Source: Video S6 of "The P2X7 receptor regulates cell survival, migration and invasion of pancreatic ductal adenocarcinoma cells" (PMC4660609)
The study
The authors use human pancreatic ductal adenocarcinoma cell lines and a non-cancer pancreatic duct line to ask what P2X7, a receptor for extracellular ATP, does in cell behaviour, using agonists and inhibitors.

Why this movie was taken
It is the untreated control for a wound assay; a companion movie shows cells given the P2X7 inhibitor AZ10606120. Panc-1 cells were grown to confluence in the two chambers of an Ibidi silicone insert in a 35 mm dish. Removing the insert leaves a cell-free gap (the "wound") with less damage than scratching. Single-panel phase contrast, 10x objective, no fluorescent marker; grey levels reflect optical density and thickness. Pictures were taken every hour for 24 h; this file has only 13 frames, so they are probably about 2 h apart. The text says proliferation was blocked with aphidicolin in the wound assays, but does not restate this for the insert method. Scale not clearly legible.

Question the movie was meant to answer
What do untreated Panc-1 cells do at the edges of a cell-free gap over a day, and does the open area change?

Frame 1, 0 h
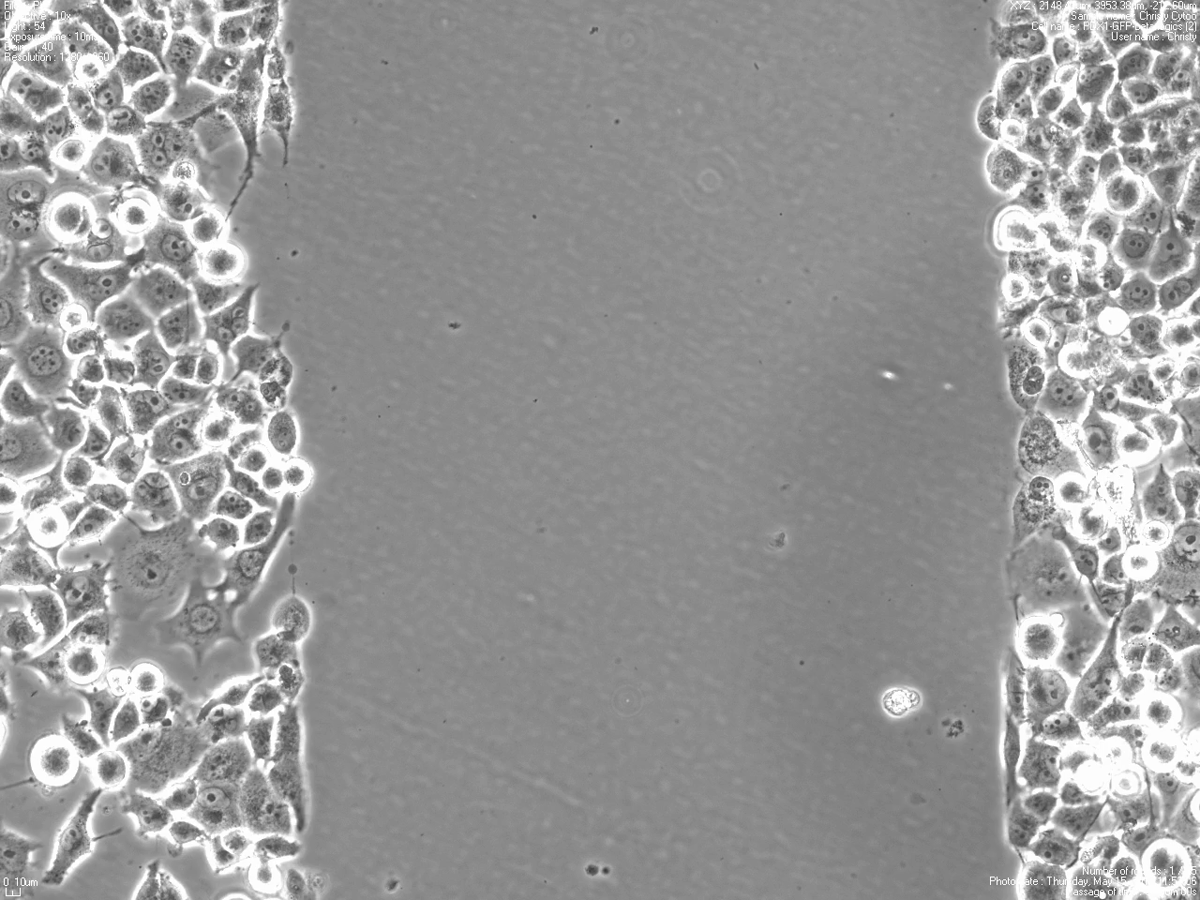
Panc-1 cells, a human pancreatic ductal carcinoma line, form two adherent sheets facing a strip of bare substrate where the silicone insert stood. In other cultured epithelial and carcinoma cells, losing neighbours on one side lets edge cells polarise: Rac and Arp2/3 drive actin into lamellipodia, integrins grip the substrate, and myosin pulls the body forward while cell–cell junctions tow followers. Panc-1 cells are known to be partly mesenchymal, so cells may also leave singly. The cells can release ATP, which could act back on their own P2X7. With no inhibitor here, the movie sets the baseline for whatever that signalling contributes.

At 0 h the system has barely begun to respond. Both margins still follow the insert wall, most edge cells are compact or lie along the border, and few broad lamellipodia reach into the gap, which holds only debris and a small refractile clump, probably dead or detached cells. The right sheet is tightly packed, whereas the left has open spaces, a few very large flat cells and thin elongated ones, so the left edge cells already had some free space. Phase-bright round cells on both sides are thick and weakly spread; they could be mitotic, loosely attached or dying, which one frame cannot distinguish.

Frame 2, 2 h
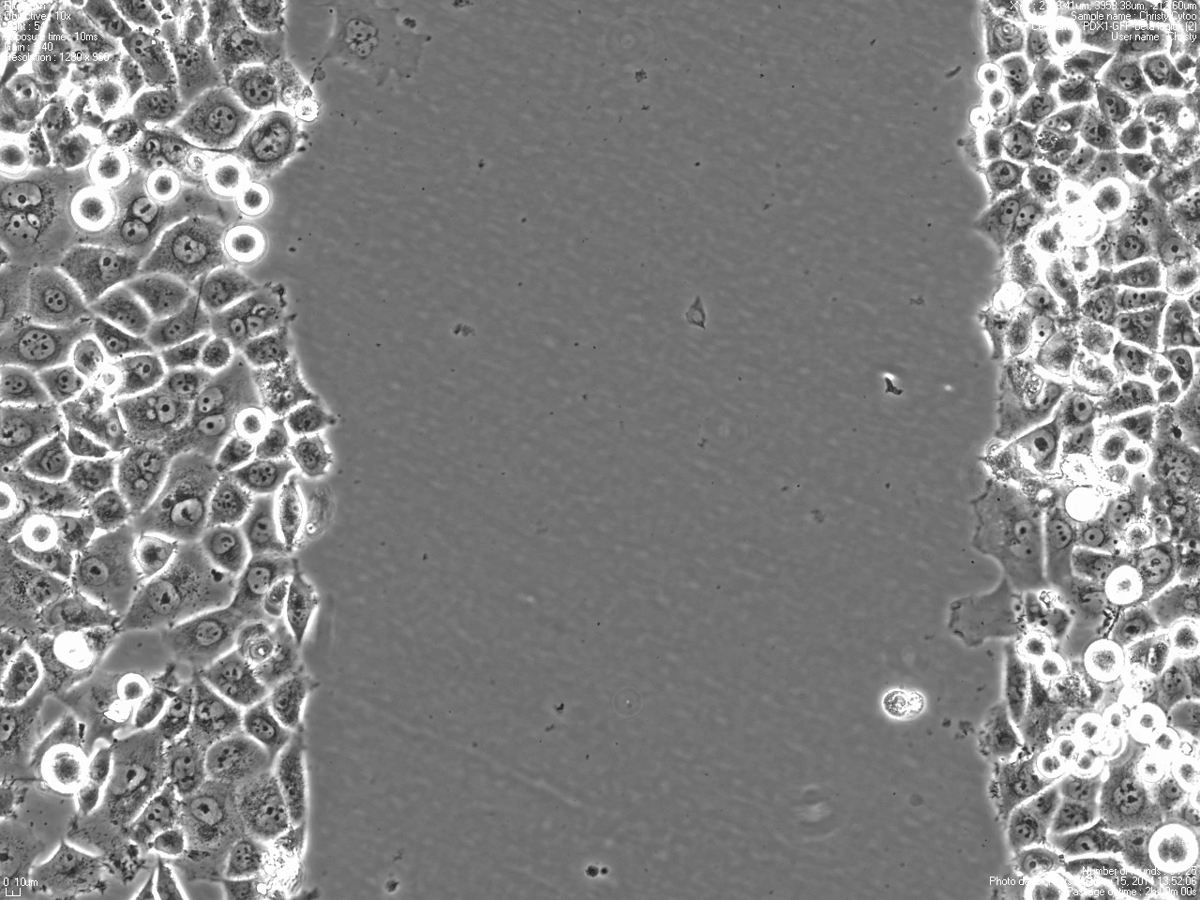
The Panc-1 cells are now polarising and spreading, but the sheets have hardly advanced. On the right margin, two edge cells have pushed broad, thin, ruffled lamellae past the old insert line, as expected of Rac- and Arp2/3-driven actin assembly on a cell's free side. At the top of the left margin, a very flat cell with a clear nucleus lies ahead of its neighbours. It could have spread from the edge or migrated in from outside the field.

Behind the left edge, many cells are broader and flatter, with distinct nucleoli, and they have closed most of the spaces seen at 0 h. Some of the early response has therefore gone into filling room within the sheet, probably through new adhesion and release of crowding rather than growth. The gap has narrowed only slightly and unevenly. Round, bright cells remain in clusters on both sides; at this spacing individual cells cannot be followed, so division remains unproven.

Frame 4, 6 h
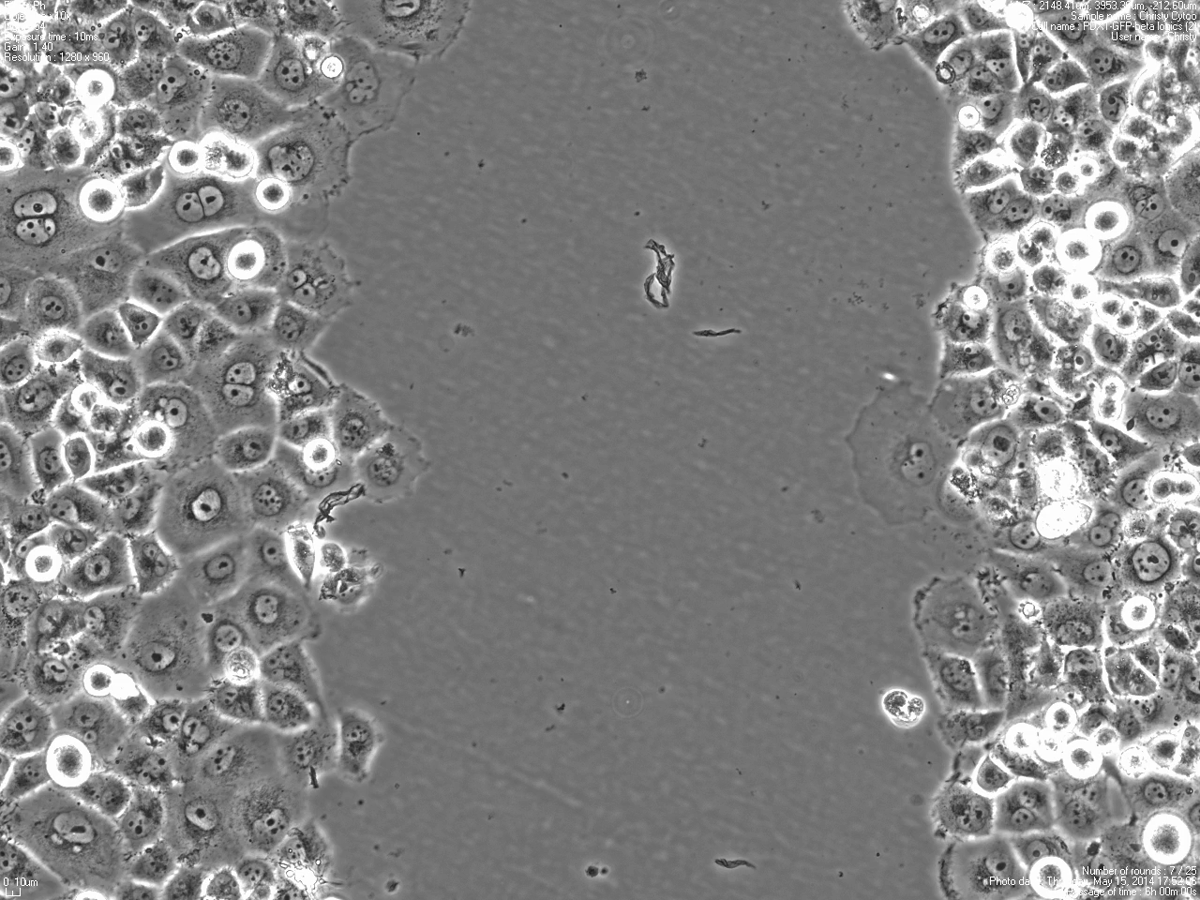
The Panc-1 sheets have moved from spreading to real migration. Between 2 and 6 h, the large flat cell on the right margin carried its nucleus well past the old insert line behind a broad lamella. Its body is therefore following, probably through new integrin adhesions at the front and myosin-driven pulling behind. Just below, a cell with a visible nucleus now occupies the place of the thin lamella seen earlier.

On the left, a wedge of cells led by two spread ones juts out, and neighbours now contact the flat cell at the top. The cells mostly advance in contact, although one near mid-margin looked nearly separate at 4 h and lies against the edge again at 6 h. Compact cells on the upper right advance too, without broad lamellae, perhaps as crowding relaxes.

The gap is modestly but clearly narrower, while the refractile clump stays put, ruling out drift. Several cells are binucleate, and bright doublets hint at division without proving it.

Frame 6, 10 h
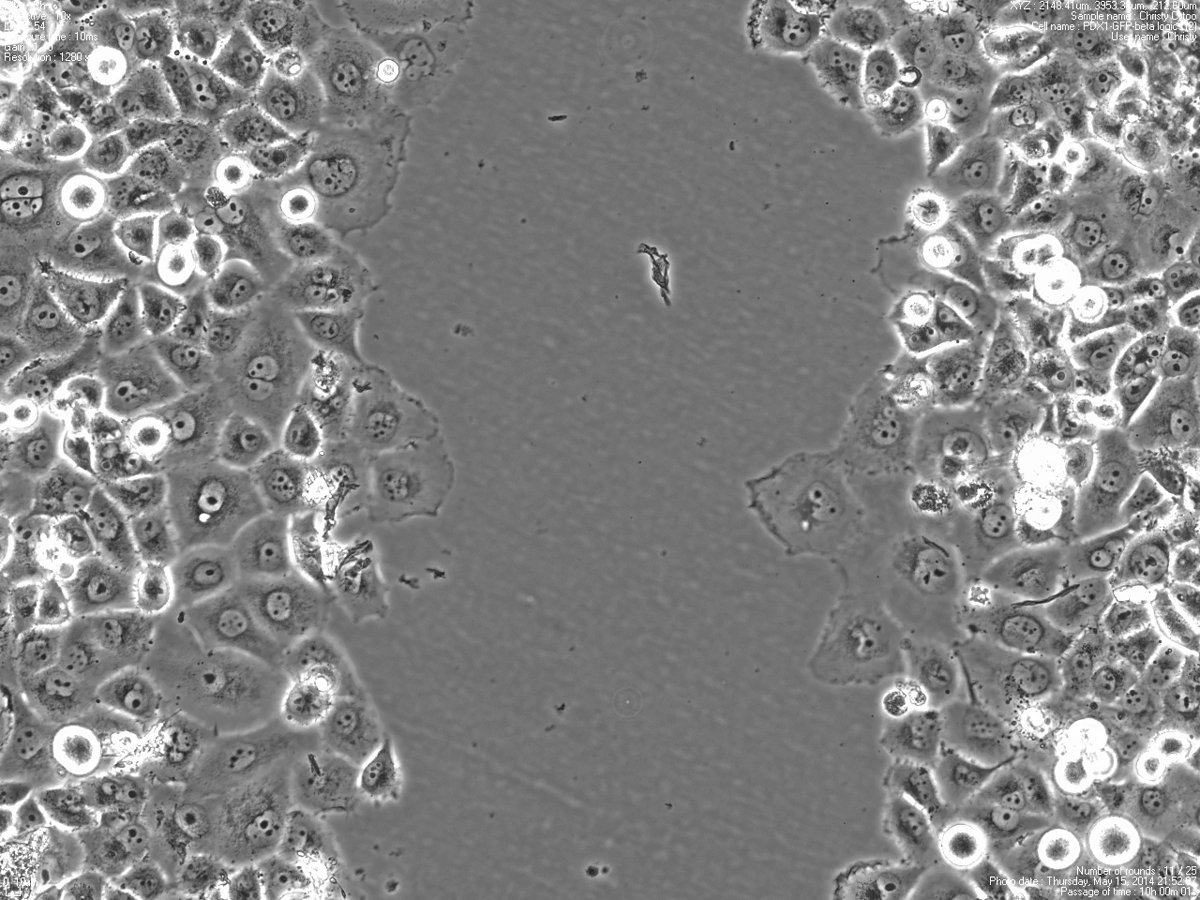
The right Panc-1 sheet now does most of the closing. From 6 to 10 h its margin gains about 57 µm, against roughly 37 µm in the previous 4 h, while the left slows to about 22 µm, so the gap as a whole closes only slightly faster than before. The large flat leader on the right hardly moved its front between 6 and 8 h while its nucleus crept forward. By 10 h front and nucleus had both surged ahead, the broad fan giving way to an angular, ruffled front. This fits a protrude-then-haul cycle, probably new adhesions followed by myosin contraction. A spread neighbour follows in contact, so the advance remains collective, and a second flat leader below it advances more evenly. On the left, the two-cell wedge gains only a little ground.

Compact upper-right cells also advance in a block, and one stretch of that margin has put out a thin new lamella. Cells behind the right edge are flatter, with clearer nuclei, supporting relief of crowding as part of the drive. The margin has caught up with the refractile doublet that lay ahead of it, which stayed put and is probably dead.

One right-edge cell that lay flat at 8 h is round by 10 h with a dark centre. Condensed chromosomes could look like this, but so could simple rounding, so division remains unproven.

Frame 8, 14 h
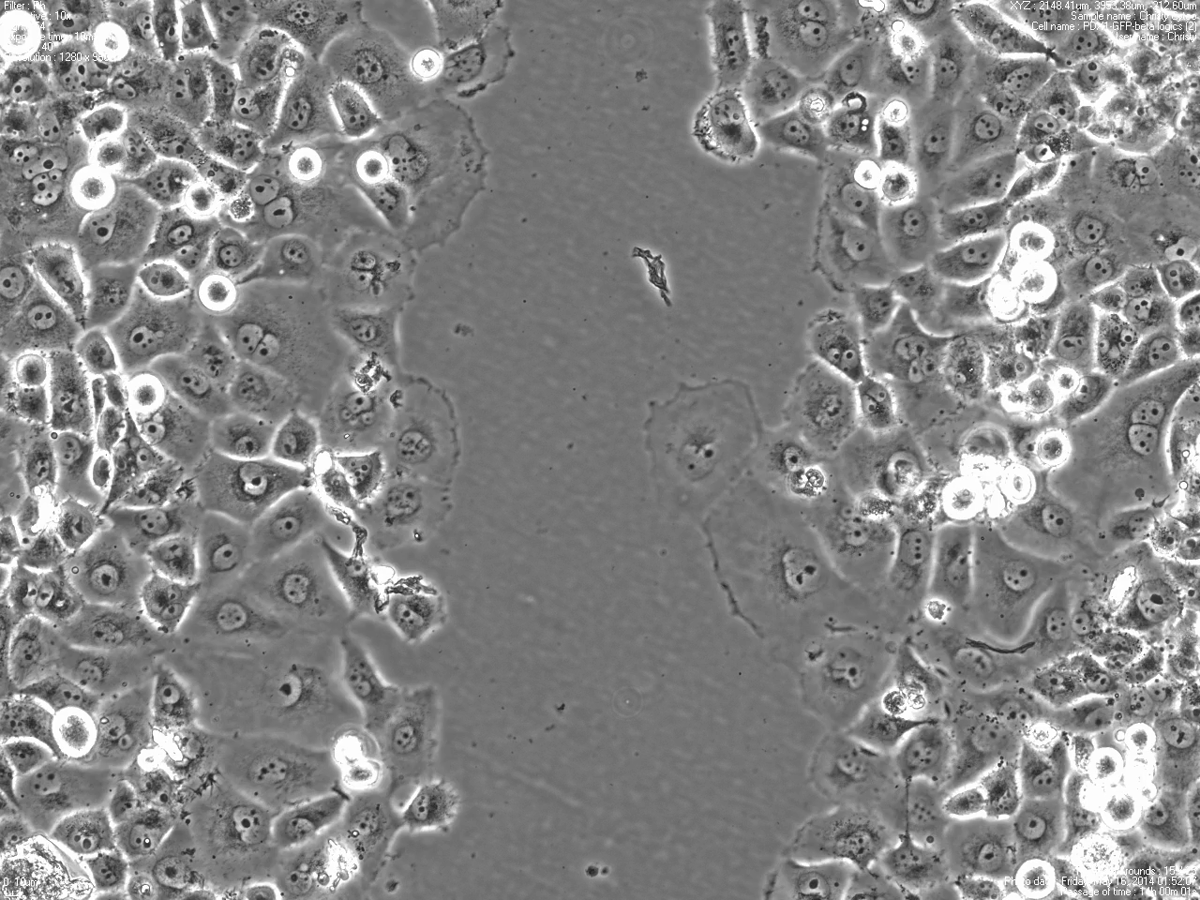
The Panc-1 cells now close the gap from both sides, and more right-hand cells are taking a leading role. The first leader's front and nucleus advance together to 12 h. The front then slows while the nucleus keeps coming, probably myosin hauling the body toward stalled adhesions. It remains the foremost mid-gap cell on that side. The flat cell just behind spreads an enormous lamella and overtakes the lower leader, whose nucleus barely moves. Rank at the edge can therefore change, perhaps because a cell with open space beside it can spread, though one overtaking does not show the cause. The pair still advances in contact.

Compact upper-right cells flatten as their margin moves in. The left sheet gains more than before: the top flat cell advances steadily, while the two-cell wedge stalls and its neighbours draw level. One left-edge cell now carries debris forward, consistent with adhesion to its surface.

The narrowest gap shrinks by about a third. The right-edge cell that rounded up by 10 h is oval at 12 h and round again at 14 h without splitting. Such long rounding does not fit a normal, brief division, so migration remains the main visible cause of closure.

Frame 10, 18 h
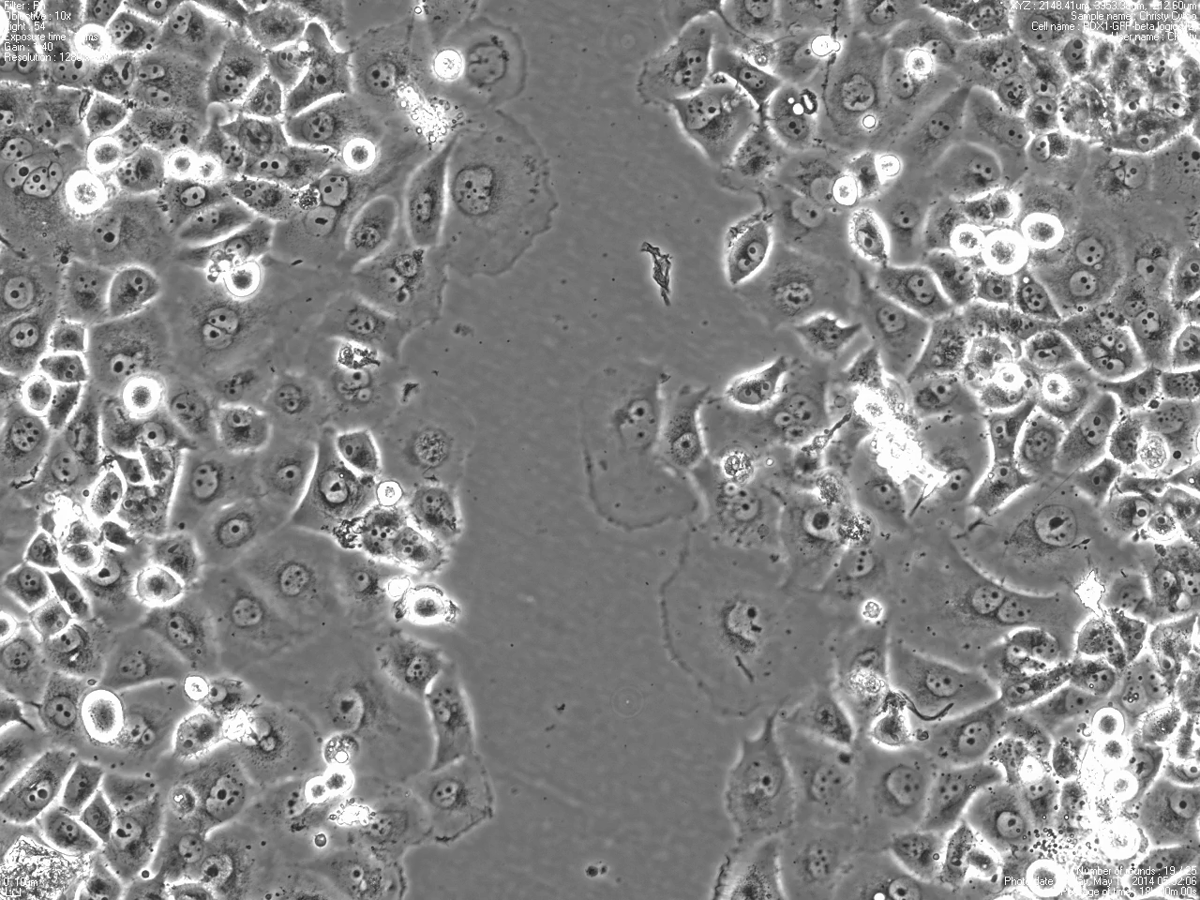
The Panc-1 cells keep closing the gap, and movement now clearly involves cells behind the margins. The narrowest opening shrinks by almost half. The first leader on the right, still foremost in mid-gap, pushes its front out mainly before 16 h; by 18 h the front slows while the nucleus keeps advancing, and its lamella spreads sideways along the gap. A compact follower moves faster than that nucleus and closes in behind. The large cell that overtook the lower leader also spreads along the gap, its nucleus following more slowly. A large binucleate cell deeper in the sheet appears to travel farther still, diagonally toward the gap. If it is the same cell, inner cells probably crawl actively as well as being towed.

Contact between the two right leaders has narrowed to a cleft, so their advance is only loosely coupled. Compact upper-right cells surge, then slow. On the left, the top flat cell advances steadily while the two-cell wedge stays stalled.

The right-edge cell that was round at 14 h has flattened again by 16 h with a single nucleus, so it rounded up without dividing. The left-edge cell that carried debris has now rounded too, for reasons the shape does not give. Behind the top flat cell, a bright round cell breaks into refractile vesicles, probably dying.

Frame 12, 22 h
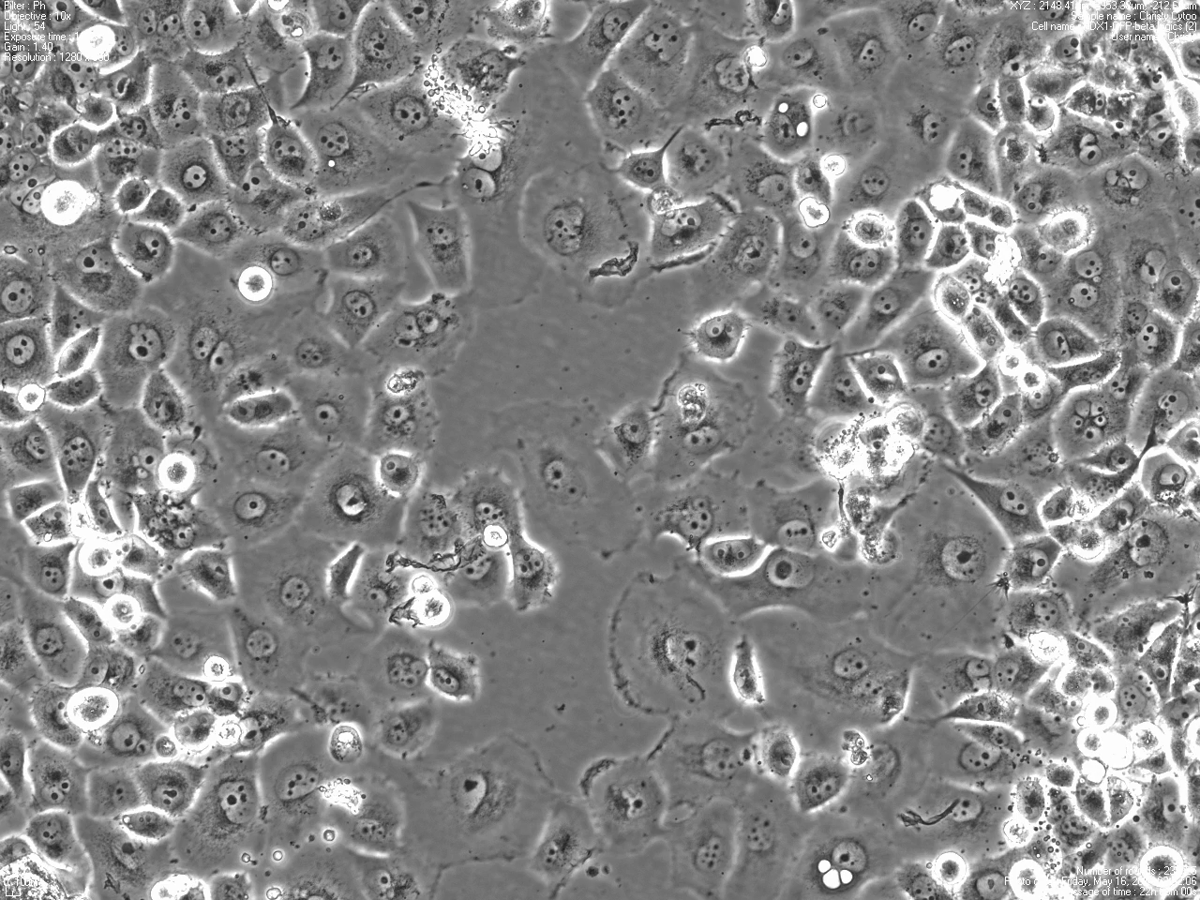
The Panc-1 sheets have moved from narrowing the gap to bridging it, splitting the strip into separate pockets of bare substrate. The top left flat cell has crossed to meet the right sheet and seems to have separated from its old neighbours, so a cell can close the gap alone. Debris long fixed in its path shifted back toward it, consistent with capture by the lamella and rearward pulling.

In mid-gap, the first right leader ran diagonally until 20 h, when its front halted a few micrometres short of an advancing left-edge cluster. Its nucleus then caught up with the stalled front while the cluster closed the remaining cleft. A front that halts near contact suggests contact inhibition, but is not proof. The large cell below it and the compact upper-right cells also moved mostly before 20 h.

At the bottom, a large left cell from behind the edge followed a front cell until it met the right sheet. A giant right-sheet cell moved gapward too, mostly before 20 h, strengthening the case for active inner cells. The rounded left-edge cell is still round with a smooth outline. That is long for an ordinary mitosis; injury, arrested division or prolonged contraction all remain possible.

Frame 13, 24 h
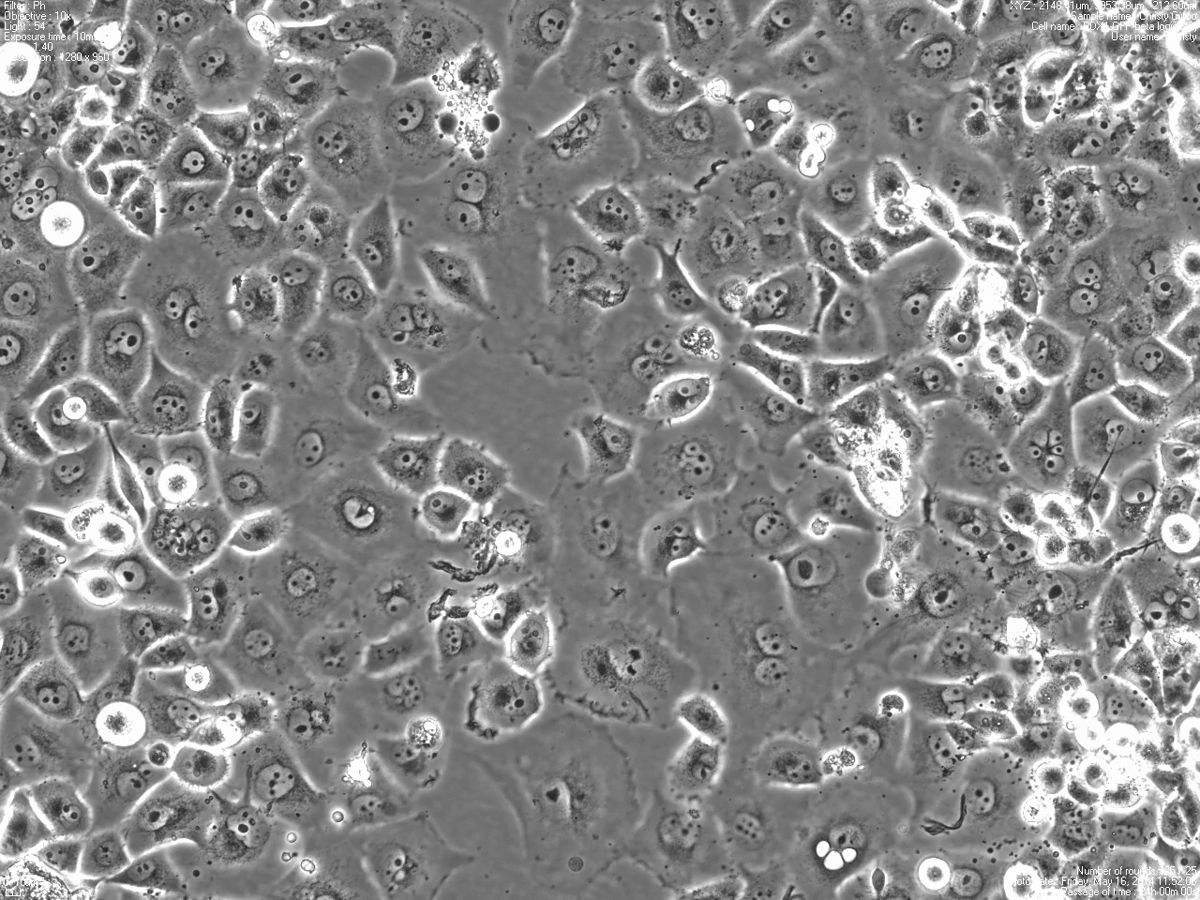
By 24 h the untreated Panc-1 cells have joined the two sheets along most of the old gap, and more than nine-tenths of the starting open area is covered. The main patch of bare substrate, in the upper half, is much smaller than at 22 h. In the lower half the large left-sheet cell carried its nucleus about 55 µm farther across, and the large lower right leader, almost stalled between 20 and 22 h, moved to meet the left cells. The left-sheet cell left its former place bare behind its trailing edge, so a migrating cell can reopen space as well as fill it.

The mid-gap leader, if its nucleus is followed correctly, backed away from the left cluster. That strengthens the case for contact inhibition of locomotion, though passive pulling could do the same. Debris on the bridging top cell now lies beside its nucleus, supporting capture and rearward transport by actin flow.

The rounded left-edge cell is gone: compact attached cells with clear nuclei lie beside its debris. It probably re-spread, though division cannot be excluded. Inside the right sheet, a cell with several clustered nuclei shifted gapward and compact cells rearranged, whereas a binucleate neighbour barely moved, so inner-cell motility is patchy. Multinucleation may reflect failed division or fusion; neither was seen. Migration and spreading explain most visible closure; P2X7's contribution requires the inhibitor comparison.

